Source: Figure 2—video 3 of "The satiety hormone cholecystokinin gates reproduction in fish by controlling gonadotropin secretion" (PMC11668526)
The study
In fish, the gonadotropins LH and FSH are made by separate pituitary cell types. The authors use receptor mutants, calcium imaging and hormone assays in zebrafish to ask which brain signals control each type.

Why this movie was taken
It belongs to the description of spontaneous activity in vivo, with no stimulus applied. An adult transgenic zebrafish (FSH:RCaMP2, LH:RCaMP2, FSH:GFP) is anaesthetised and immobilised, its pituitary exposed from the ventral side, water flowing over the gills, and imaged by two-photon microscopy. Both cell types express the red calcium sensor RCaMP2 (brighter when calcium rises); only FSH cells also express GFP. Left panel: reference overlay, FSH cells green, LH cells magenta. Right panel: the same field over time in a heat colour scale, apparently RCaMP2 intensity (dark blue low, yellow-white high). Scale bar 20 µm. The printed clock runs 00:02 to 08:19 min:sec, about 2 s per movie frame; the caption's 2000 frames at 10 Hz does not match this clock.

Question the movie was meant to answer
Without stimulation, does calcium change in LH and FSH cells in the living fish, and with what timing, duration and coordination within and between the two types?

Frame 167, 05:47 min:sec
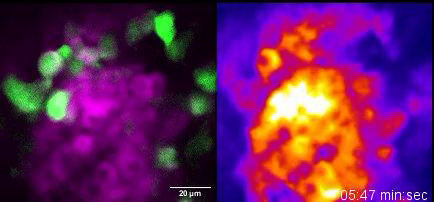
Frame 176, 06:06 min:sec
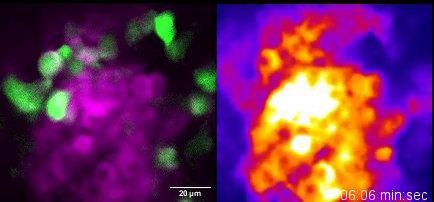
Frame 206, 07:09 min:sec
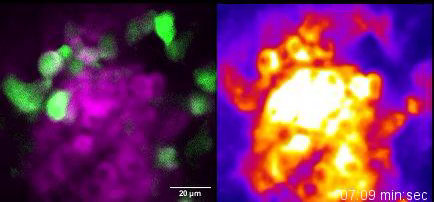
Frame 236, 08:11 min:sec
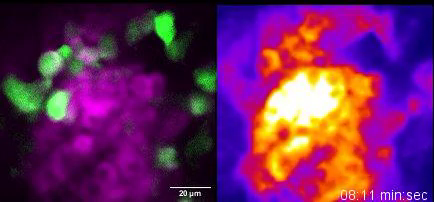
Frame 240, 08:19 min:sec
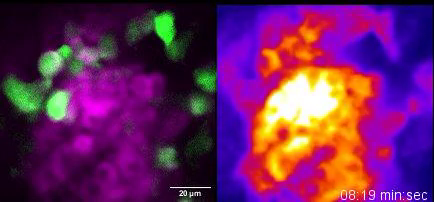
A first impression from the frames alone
FSH transients start only when LH recruitment is fullest, then appear one after another around the edge of the LH mass. Seen: no FSH cell fires a sharp transient in the first six and a half minutes. After LH recruitment is fullest (about 06:27), the bright-rimmed cell fires at 06:35, its neighbours by about 06:50, the strongest GFP and field-edge cells at 06:50-06:54, and the far-flank cell steps up at about 07:02. This order roughly follows the perimeter away from the first cell. The elongated cell breaks the order: it lies close to the first cell but fires only at 07:00. Inference: a factor released by loaded LH cells, a signal relayed between FSH cells, or a separate delayed brain input could each give a one-minute lag. The exception weakens a simple radial diffusion model and favours contacts or cell-specific thresholds.

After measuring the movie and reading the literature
FSH cells spike late, in no proven order
In one recording of one live fish, 10 of 14 sites marked as FSH cells gave their sharpest calcium rise about 40 seconds or more after the LH cells lit up together; many had already brightened slowly with the LH cells, no order around the LH mass could be shown, and the cause was not tested.

Two tests that the interpretation needs are missing or came out weak. Nothing here blocks an input or silences LH cells, and there is no second spontaneous in vivo LH episode. The perimeter order, tested over ten cells, is not significant (angle rho 0.47, p 0.10; distance rho 0.30, p 0.23), although with so few cells it is not excluded.

What is seen is one episode in one fish. LH cells rise together, reaching half-rise at frame 169 and 90% at 182. Ten of 14 GFP-marked ROIs then have their sharpest rise at or after frame 189.5, eight of them strongly. FSH ROIs tested show no comparable rise in frames 30-150. The first reader's broad timing is therefore right.

The wording that FSH cells start only at the LH maximum is too strong. Ten of 14 ROIs brighten slowly at frames 157-170. Much may be light from LH neighbours: after surround subtraction only three of 11 gain clearly, two of them isolated flank cells. The strongest GFP cell also steps up at 183.5, before the supposed first cell. A cell touching the first one fires 13 frames later, and the near-perfect order appears only when three cells are dropped post hoc.

Some results favour a local relay. The bright-rimmed cell leads F2b in three of three beats, by 4, 4 and 1 frames, and the elongated cell's process meets it with near-simultaneous firing. F2a has weak GFP, several spikes extend beyond GFP outlines, and a focus shift earlier in the movie is likely.

Other movies do not settle the cause. A fish captioned as FSH-only has asynchronous transients at 15 of 16 activity-selected, unlabelled spots. With GnRH in the LH-only movie, sharp transients appear in 2 of 19 FSH ROIs, yet five of 19 rise slowly after LH, which suits an LH-to-FSH effect or bleed. In another GnRH movie median timing is equal, with an analysis window that clips early rises. CCK raises 70 of 83 FSH and 17 of 94 LH ROIs, the LH ones earlier.

I favour a shared or parallel input with cell-specific FSH thresholds, at about even odds; an LH-to-FSH signal is the main rival. Both are inference.

The paper already reports LH followed by a less synchronized FSH rise in three of seven fish, marks two successive FSH cells in Figure 2C, and plots the staggered spikes and slow rise in its supplementary heatmap. It is also the nearest paper opened. What remains new is an unproven spatial order, so interest is low.

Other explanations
1. LH-to-FSH signal, about 30%. For: LH precedes spikes by 16-43 s; in Fig 3 video 3, 5 of 19 FSH ROIs rise a median 32 frames after LH (neighbour bleed not excluded); no GnRH-receptor transcript was enriched in zebrafish FSH cells. Against: sharp FSH transients in only 2 of 19 ROIs in that movie; no clear median lag in Fig 3 video 1 (clipped window); gap-junction blockers did not reduce FSH release in tilapia, which does not exclude a secreted factor. Test missing: silence or activate LH cells.
2. FSH-to-FSH relay, about 12%. For: constant leader in 3 of 3 beats, similar delays in the first two, and an elongated cell whose process reaches the bright-rimmed cell and fires within one frame of its second spike. Against: order not significant over ten cells, touching cell late, third delay 1 frame. Test missing: more episodes, coupling block.
3. Bleed, focus or motion, about 5% for the large spikes, higher for the slow rises. Spikes are cell-sized and differently timed with small motion, but a focus shift is likely earlier in the movie. Eight of 11 ROIs show little or no slow contrast rise.
The rest, about 3%, is chance timing. Mixed cell identity may add: 81% of FSH cells express lhb.

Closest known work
PMC11668526 (source, opened) is nearest: same recording, LH then less synchronized FSH. Left as new: only an unproven perimeter order and the early slow rise as a described feature, itself visible in the heatmap.
PMC4815020 (opened, passages): coupled LH network and looser FSH cells with process contacts; gap-junction blockers abolish LH but not FSH responses; no in vivo LH-then-FSH calcium event in passages read.
PMC11565244 (opened, passages): zebrafish single-cell data, GnRH receptor in LH not FSH cells; 81% of FSH cells express lhb; no calcium timing in passages read.
PMC11211334 (opened, passages): medaka CCK raises FSH but not LH calcium; GnRH gives a weaker FSH response. It cites Hodne et al. 2019 on indirect GnRH responses of medaka Fsh cells through cellular networks; I know that from its title only.
PMC8234412 (not opened): LH and FSH transcriptomes.

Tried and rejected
Motion or a frame jump as the main cause of the large spikes: unlikely. Saturation as the cause of LH-before-FSH: unlikely, since timing is the same in unsaturated pixels. Relay by distance or angle: not significant with ten cells, so unproven rather than excluded. Fixed-delay relay: delays 4, 4, 1; inconclusive. bigL was dropped from the order test (overlap with saturated LH). Corrected from my first draft: spikes are not confined to GFP outlines, motion was not always below 0.5 px, F2d contrast does rise, FSH cells in Fig 3 video 3 are not all silent, and the GnRH lag is not measured to two frames. The first motion script failed and was redone. The basal-to-GnRH splice at frame 300 in Fig 3 video 1 was left out.

